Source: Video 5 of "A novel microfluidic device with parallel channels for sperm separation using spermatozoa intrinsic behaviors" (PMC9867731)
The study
The authors build a microfluidic chip meant to sort human sperm by how they respond to flow and to walls. Fresh human semen, diluted 1:2 in human tubal fluid (HTF) medium, is pumped through four parallel main channels. Hollow obstacles along the walls connect through narrow curved channels (90 µm wide; microchannels 100 µm deep) to target (extraction) reservoirs. Injected flow rates of 0 to 6 µl/min were tested.

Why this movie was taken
It looks at an extraction reservoir, at the end of the path through the narrow curved channels. The movie opens with a text card, which says that the black circle in the middle of the reservoir is due to a hole punched in the device for later extraction. No fluorescent marker or dye is mentioned; the view is a single panel. Recordings were made at 30 frames per second with a Dino-Lite AM7115MZTL microscope at 700X. The flow rate and the time since injection for this clip are not stated; there is no clock or scale bar in the frames shown, and the playback speed is unsure.

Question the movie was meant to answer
What is present in the extraction reservoir, where is it, and does any of it move?

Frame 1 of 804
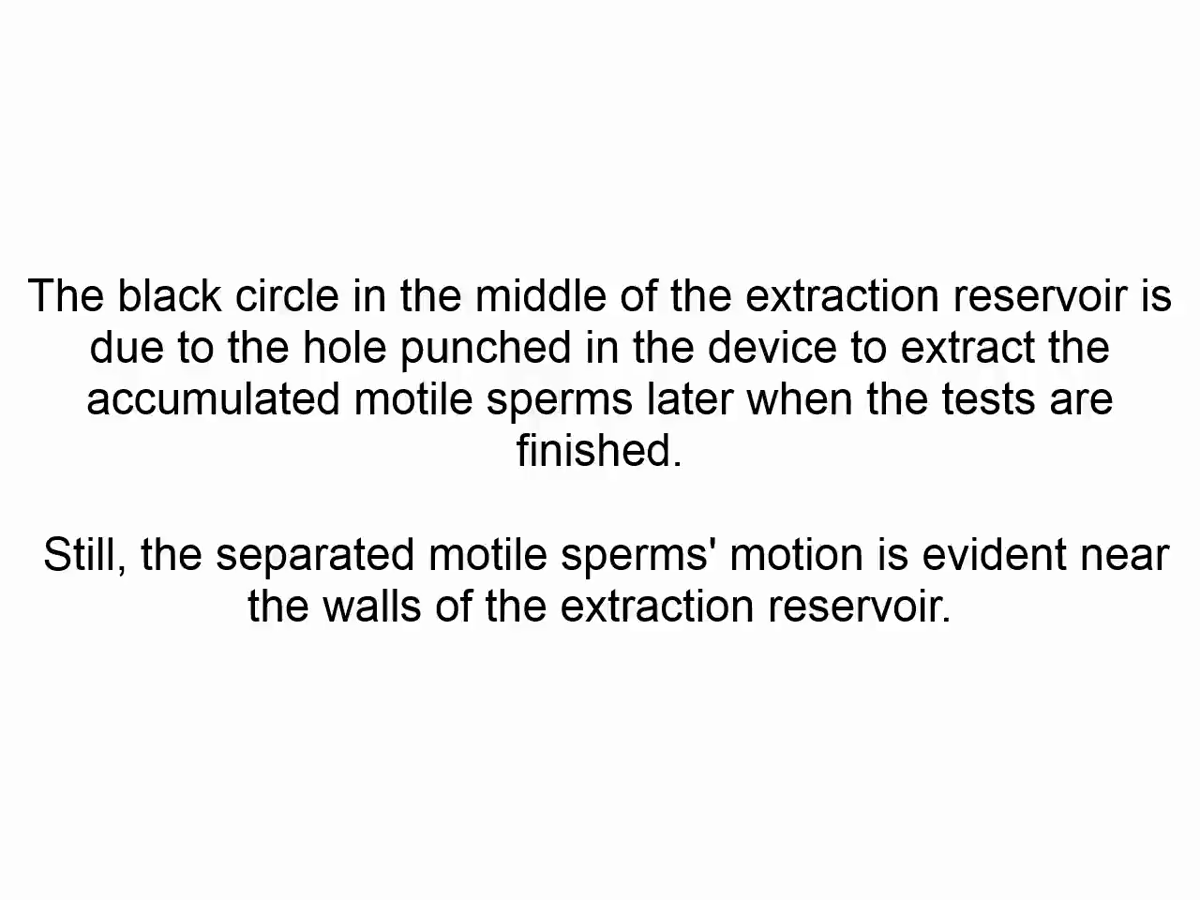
Human sperm are self-propelled cells. Each has a compact head carrying the paternal DNA, a midpiece packed with mitochondria, and a flagellum of roughly 50 µm, in which dynein motors slide microtubule doublets to make the bending waves that push the cell forward. In other work, swimming sperm collect at surfaces and follow walls and corners, through hydrodynamic and steric contact between beating tail and boundary, and in shear near a wall many turn to swim upstream (rheotaxis). Dead or immotile cells can do neither actively; they drift with the flow or settle.

The chip turns these behaviours into a filter: sperm that steer along the walls should leave the main stream, pass through the narrow curved channels and gather in the extraction reservoir. The HTF medium supplies the salts and energy substrates that sustain beating. This clip tests the end of that route, asking whether cells are there, where they lie, and whether they swim or are merely carried in.

The sperm's state cannot be judged yet, because this frame holds only the authors' text card. It claims that motile sperm move near the reservoir walls and warns that the punched hole darkens the middle, so cells there may go unseen, and apparent wall enrichment will need caution.

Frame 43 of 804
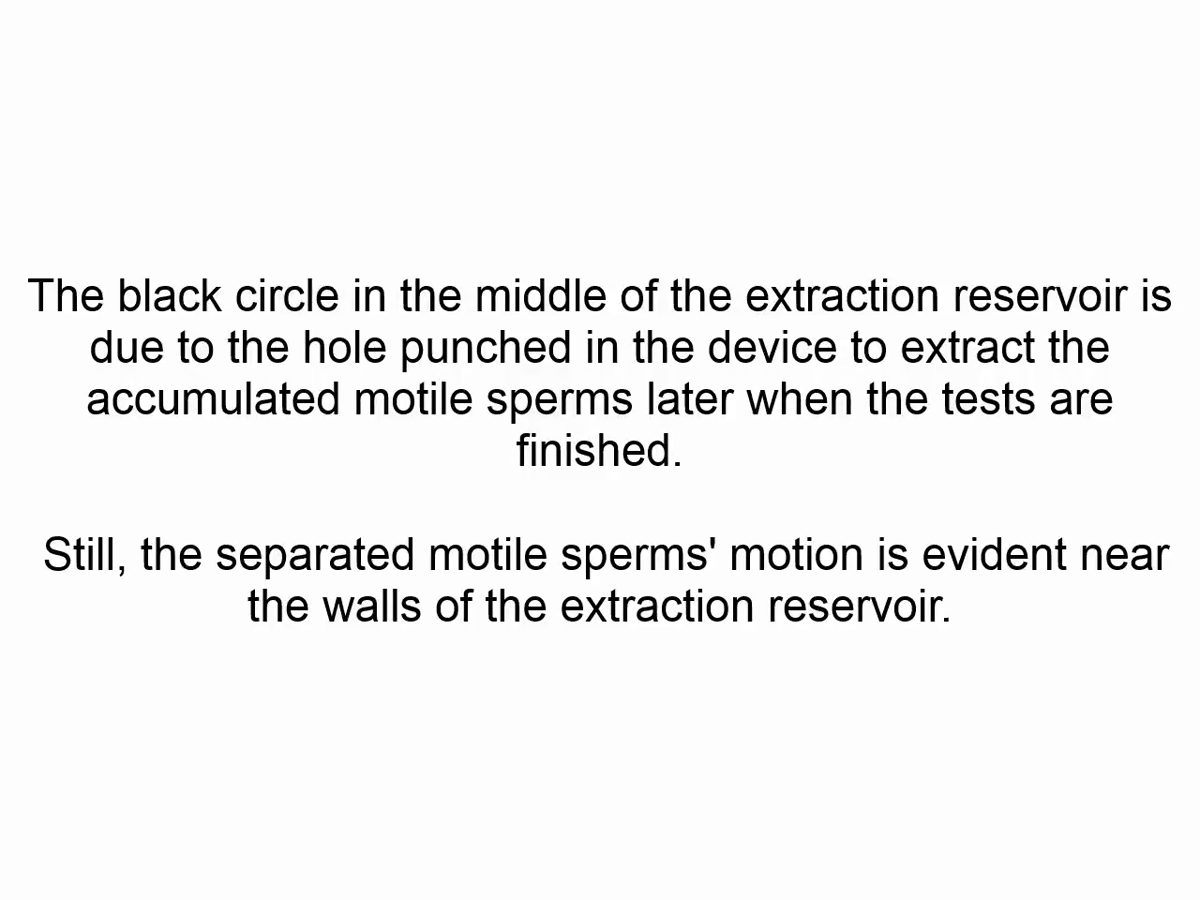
The sperm remain out of view: the same text card fills this frame, so the interval adds nothing about whether cells have reached the reservoir, where they lie or whether they beat. The authors' statement that separated motile sperm move near the walls is still a claim to be tested, not an observation.

When the reservoir appears, self-propulsion should be told from drift by how the cells move relative to each other. Swimming sperm would travel in different directions and at different speeds, with heads that wobble from side to side as the flagellum beats, whereas passive cells carried by residual flow would share one local direction and speed.

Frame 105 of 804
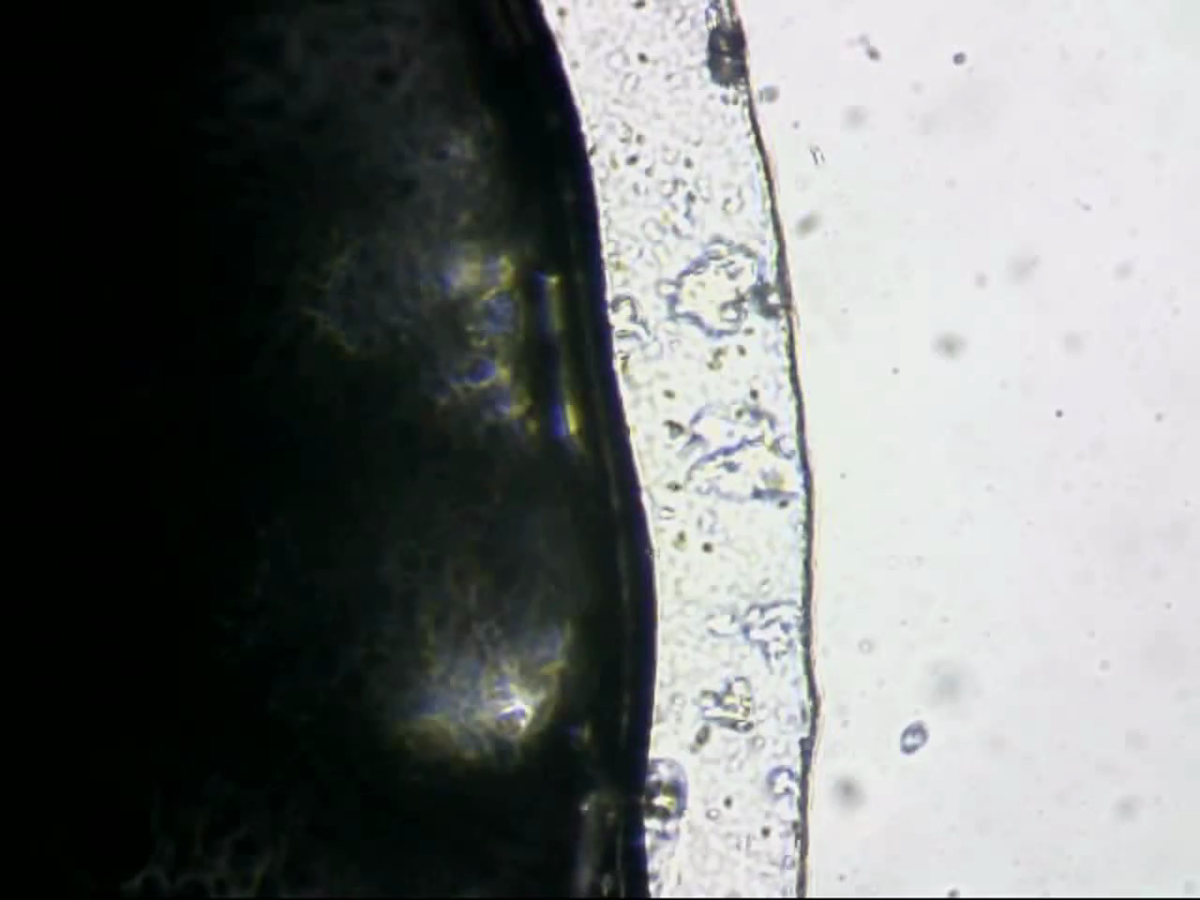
The extraction reservoir now comes into view, and it probably holds sperm, though one live frame cannot show whether any of them swim. Many small rounded or oval bodies, plausibly sperm heads, lie in the narrow lit strip between the dark punched hole and the reservoir's outer wall, densest at one end of the strip. No flagella can be resolved, so round cells from semen, debris or roughness of the chip surface could account for some of them.

The larger irregular patches, some touching the wall, may be clumped cells, seminal residue or marks on the chip material. Beyond the wall, the sparse and mostly blurred specks probably lie in or on the solid chip rather than in the medium.

The bodies occupy the whole width of the strip rather than lining the wall, so this frame gives no clear sign of wall-following. Because the hole hides the reservoir's centre, wall enrichment cannot be judged.

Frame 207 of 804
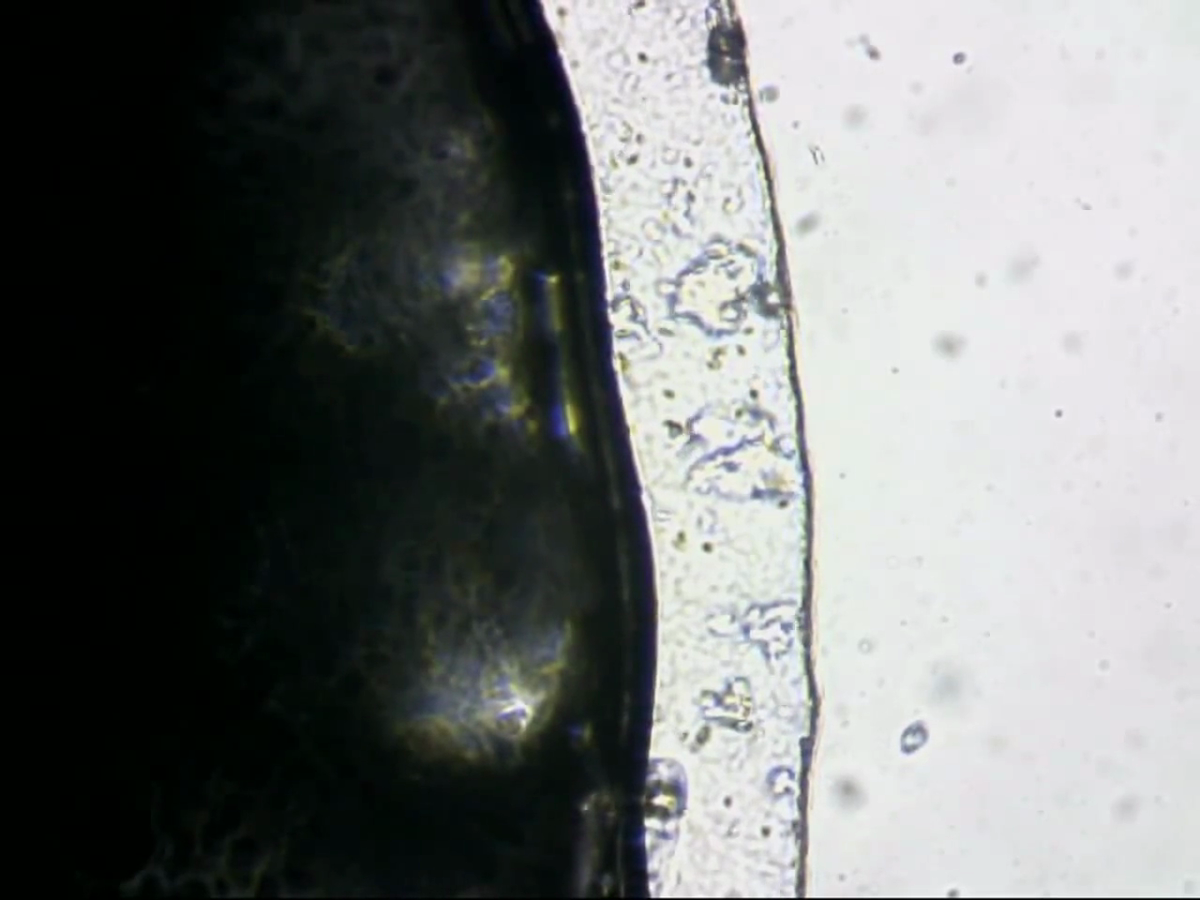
Motile sperm, recognised by how they move because no tail is resolved, swim through the reservoir, and several travel along its outer wall. As the clip opens, two dark head-sized bodies run along the wall away from the densely populated end until they pass out of view. Meanwhile a slower, blurred one hugs the same wall in the opposite direction, crossing one of them about a second in, and fainter heads also run along the wall toward the crowd. One shared current could not carry neighbours at one wall in opposite directions, so flagellar propulsion is by far the best explanation.

Other dark bodies move along the hole's edge and through open medium. If the magnification matches that of the companion channel clips and playback is normal, the faster cells cover roughly 60–100 µm/s and the slow one about 25 µm/s. Human sperm differ widely in vigour, so this spread is not surprising.

Most bodies stay put, including a pair of neighbours. The irregular patches and the wall-attached clump keep their shape and place, so they are probably adhered residue or chip marks, and the equally fixed specks beyond the wall probably lie in or on the solid chip.

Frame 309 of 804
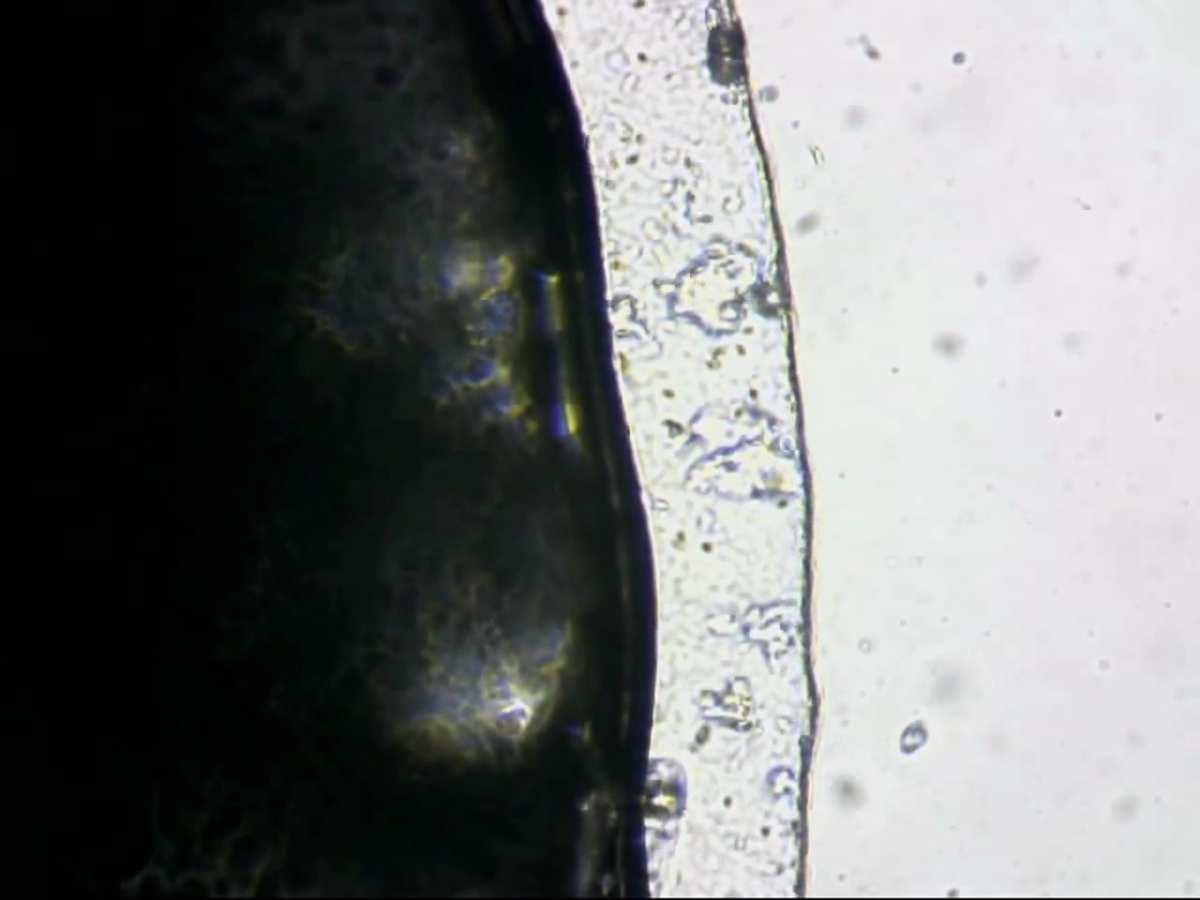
Sperm continue to use the outer wall as a guide while a larger immobile population stays in place. From about one second into this interval, a dark head enters near the far end and runs along the wall toward the crowded end, staying within about one head length of it for some 150 µm by the close. Others follow it in the same lane, and the slow cell seen earlier keeps creeping the same way at about 25 µm/s. Early on, one dark body still goes the opposite way. Opposed directions and unequal speeds at one wall fit independent swimming, not a stream.

In other work, human sperm follow boundaries in microchannels (PMC7299960), and bull sperm swim chiefly in the corners where wall meets floor or ceiling (PMC4876399). Depth is not resolved here, so wall-following and corner-following cannot be told apart.

At the crowded end loose bodies again rearrange, while the neighbouring pair and most other small bodies hold their places. The fixed bodies may be dead or exhausted sperm that settled, live cells stuck by head or tail, or non-sperm material; stillness alone cannot distinguish these.

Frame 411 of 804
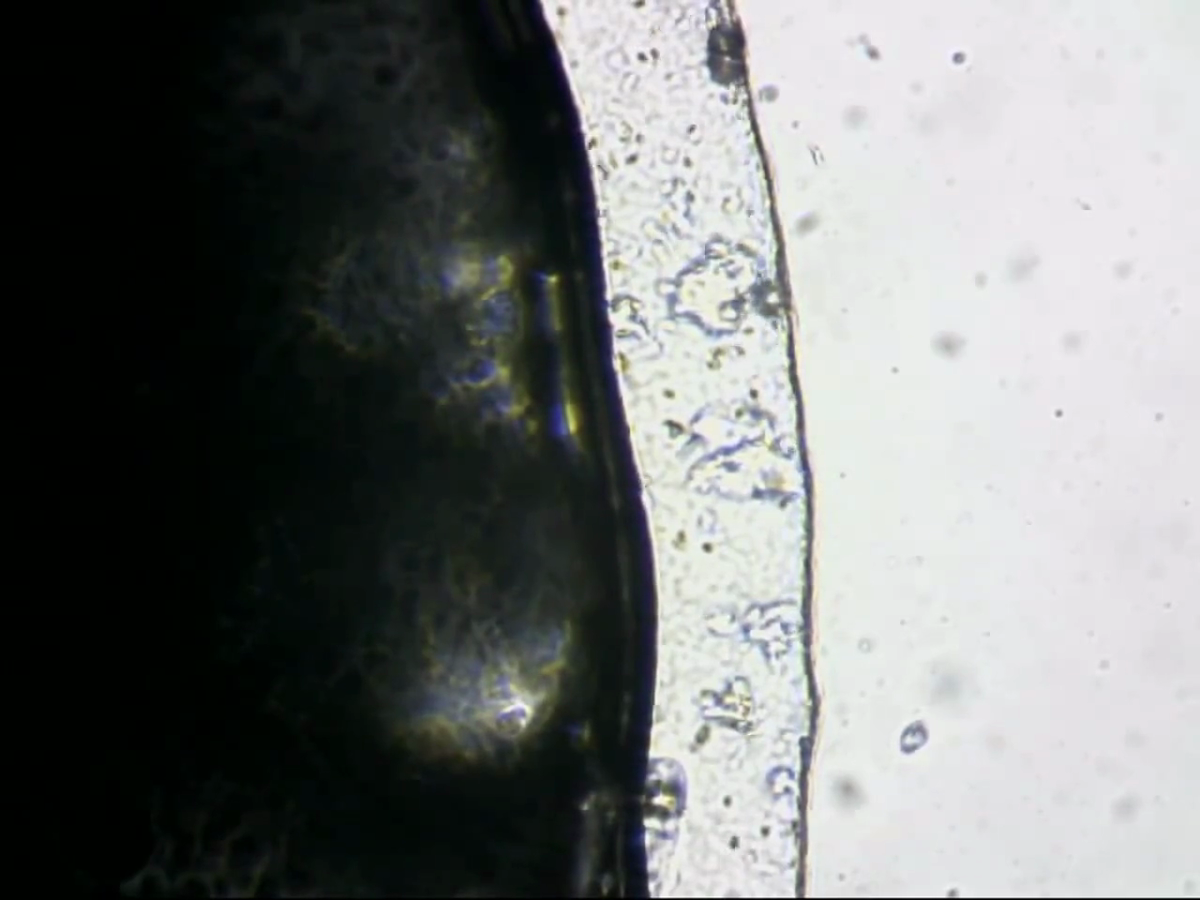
The wall-following sperm from the last interval completes its run: it keeps to the outer wall, squeezes past the dark clump attached there and carries on to the crowded end. The whole path is about 300 µm in some 4.7 s, or roughly 65 µm/s at normal playback, brisk for a progressive human sperm and far beyond Brownian motion. Several more cells follow along the same wall in the same direction.

Not all of them get past the clump. Some slow, lose the wall or swing inward beside it, and at least one works its way into the strip, so an obstacle only a few head lengths across can probably break the contact that steers a wall-following cell.

A pale, ring-like body near the hole's edge creeps along it toward the crowded end, at only a few micrometres per second. It may be a round cell or a poorly motile sperm, carried by a weak local current or beating feebly. The neighbouring pair and the patches have not moved, which fits material settled or stuck on a surface.

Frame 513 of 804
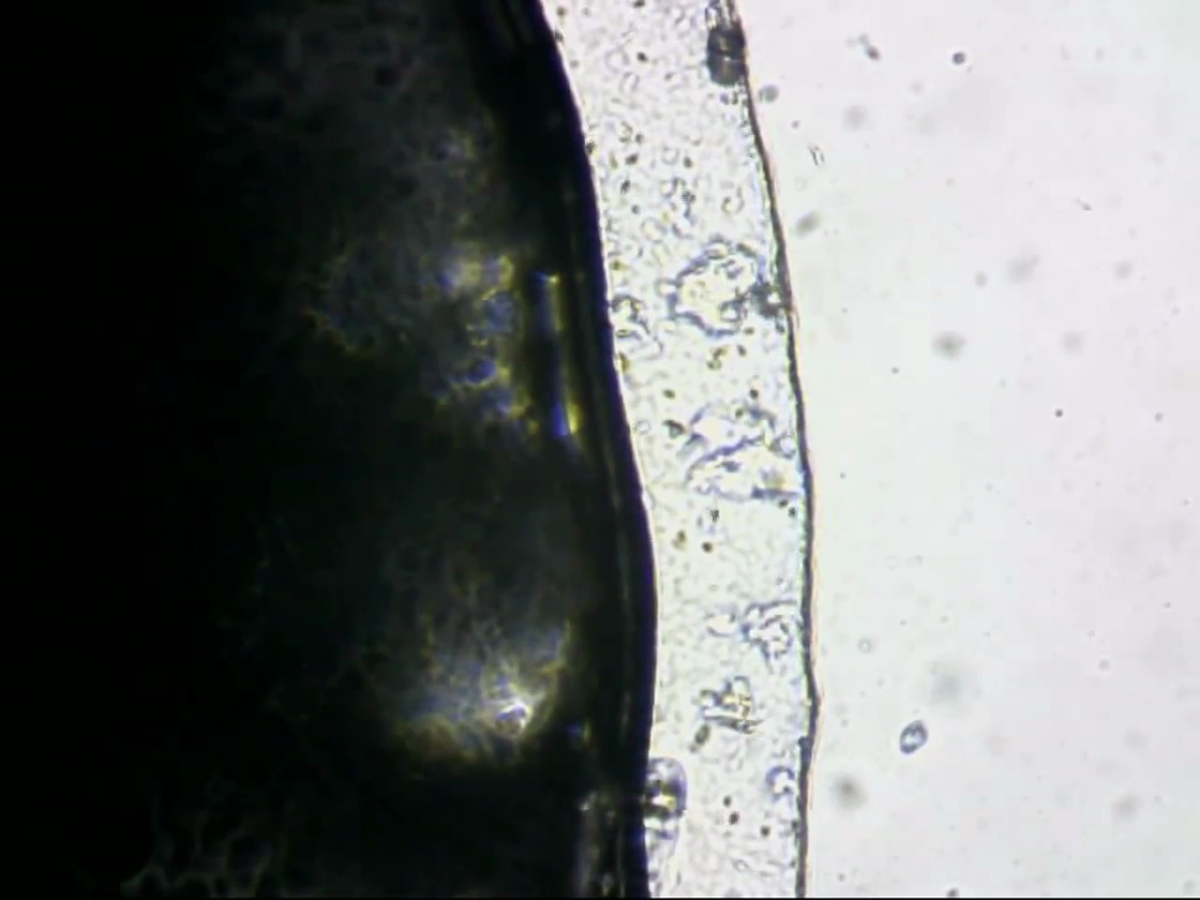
Another sperm swims the length of the outer wall toward the crowded end. It enters near the far end early in the interval, keeps within about a head length of the wall past the adhered patches, and by the close is the dark body beside the wall just beyond the larger irregular patches. Its steady path, about 160 µm in 3 s, shows sustained wall-following rather than a chance visit. Earlier, a few cells gathered near the wall-attached clump move in short, uneven paths around it.

At the close, a dark body approaching the long-immobile pair comes from the crowded side, moving opposite to the wall swimmer. Swimmers taking opposite courses argue again for independent flagellar beating.

A pale, ring-like body in open medium near the outer wall creeps slowly away from the crowded end, while the one at the hole's edge creeps the other way. Their pace of a few micrometres per second leaves room for weak, uneven currents or feeble beating, but is far too slow to account for the dark swimmers. The fixed population has not visibly grown, so there is no sign of swimmers settling or sticking in number.

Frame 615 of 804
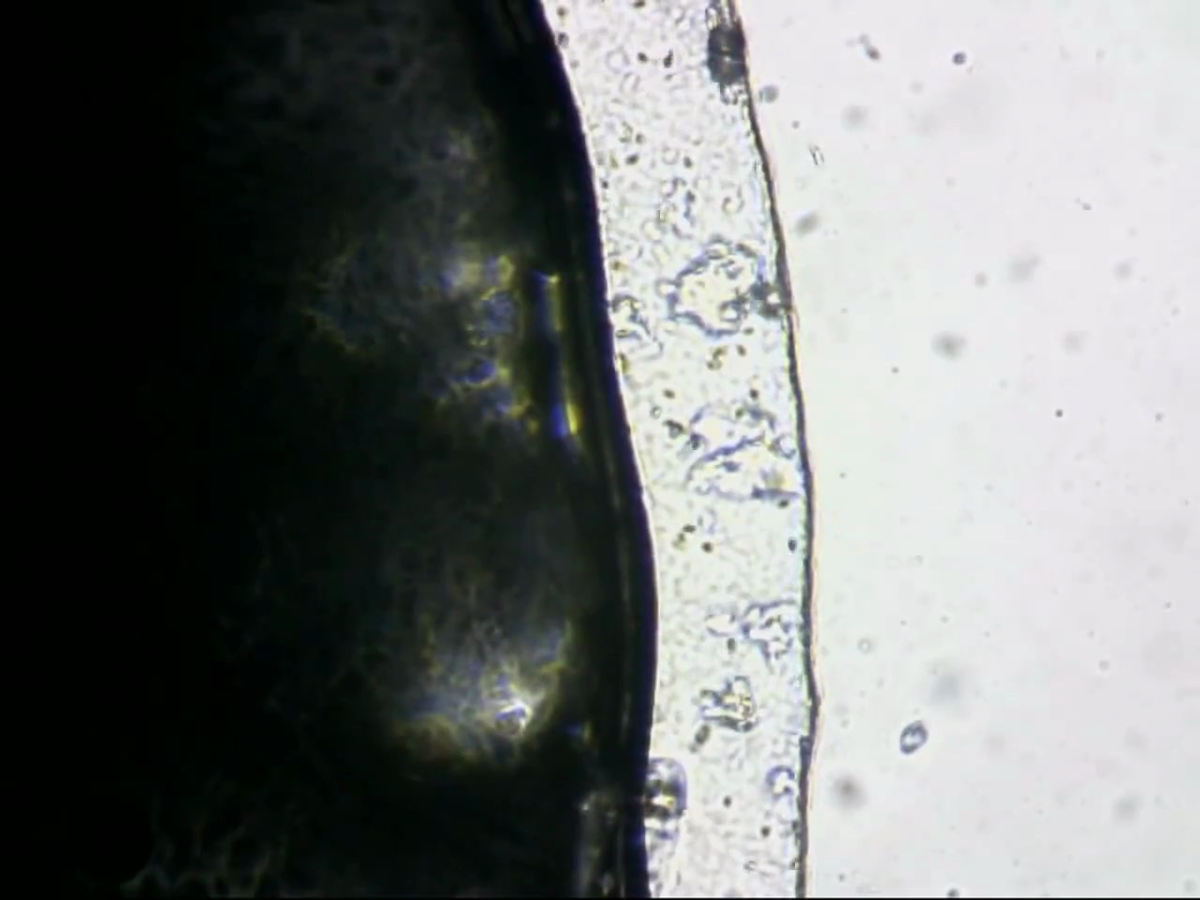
Wall-following sperm keep arriving, and some leave the wall where the clump obstructs it. The cell that lay beside the wall at the start runs on toward the crowded end, then turns inward beside the clump, as does another behind it. A fresh swimmer enters at the far end soon after and is the dark body near the wall, beyond the irregular patches, at the close. It slows over part of its run without losing the wall.

A sperm at a wall is held there because its beating tail keeps pressing the head toward the surface; a bump or corner can point it outward, so the clump probably deflects these cells. The escape itself is seen, the mechanical cause is inferred.

The dark body that had reached the long-immobile pair carries on past it, away from the crowded end, so it was passing rather than adhering. Another body moves close to the pair's other side at the close, while a different one crosses near the small irregular patch farther along. Nearby fixed bodies and the patches do not shift, so independent steering remains the best explanation.

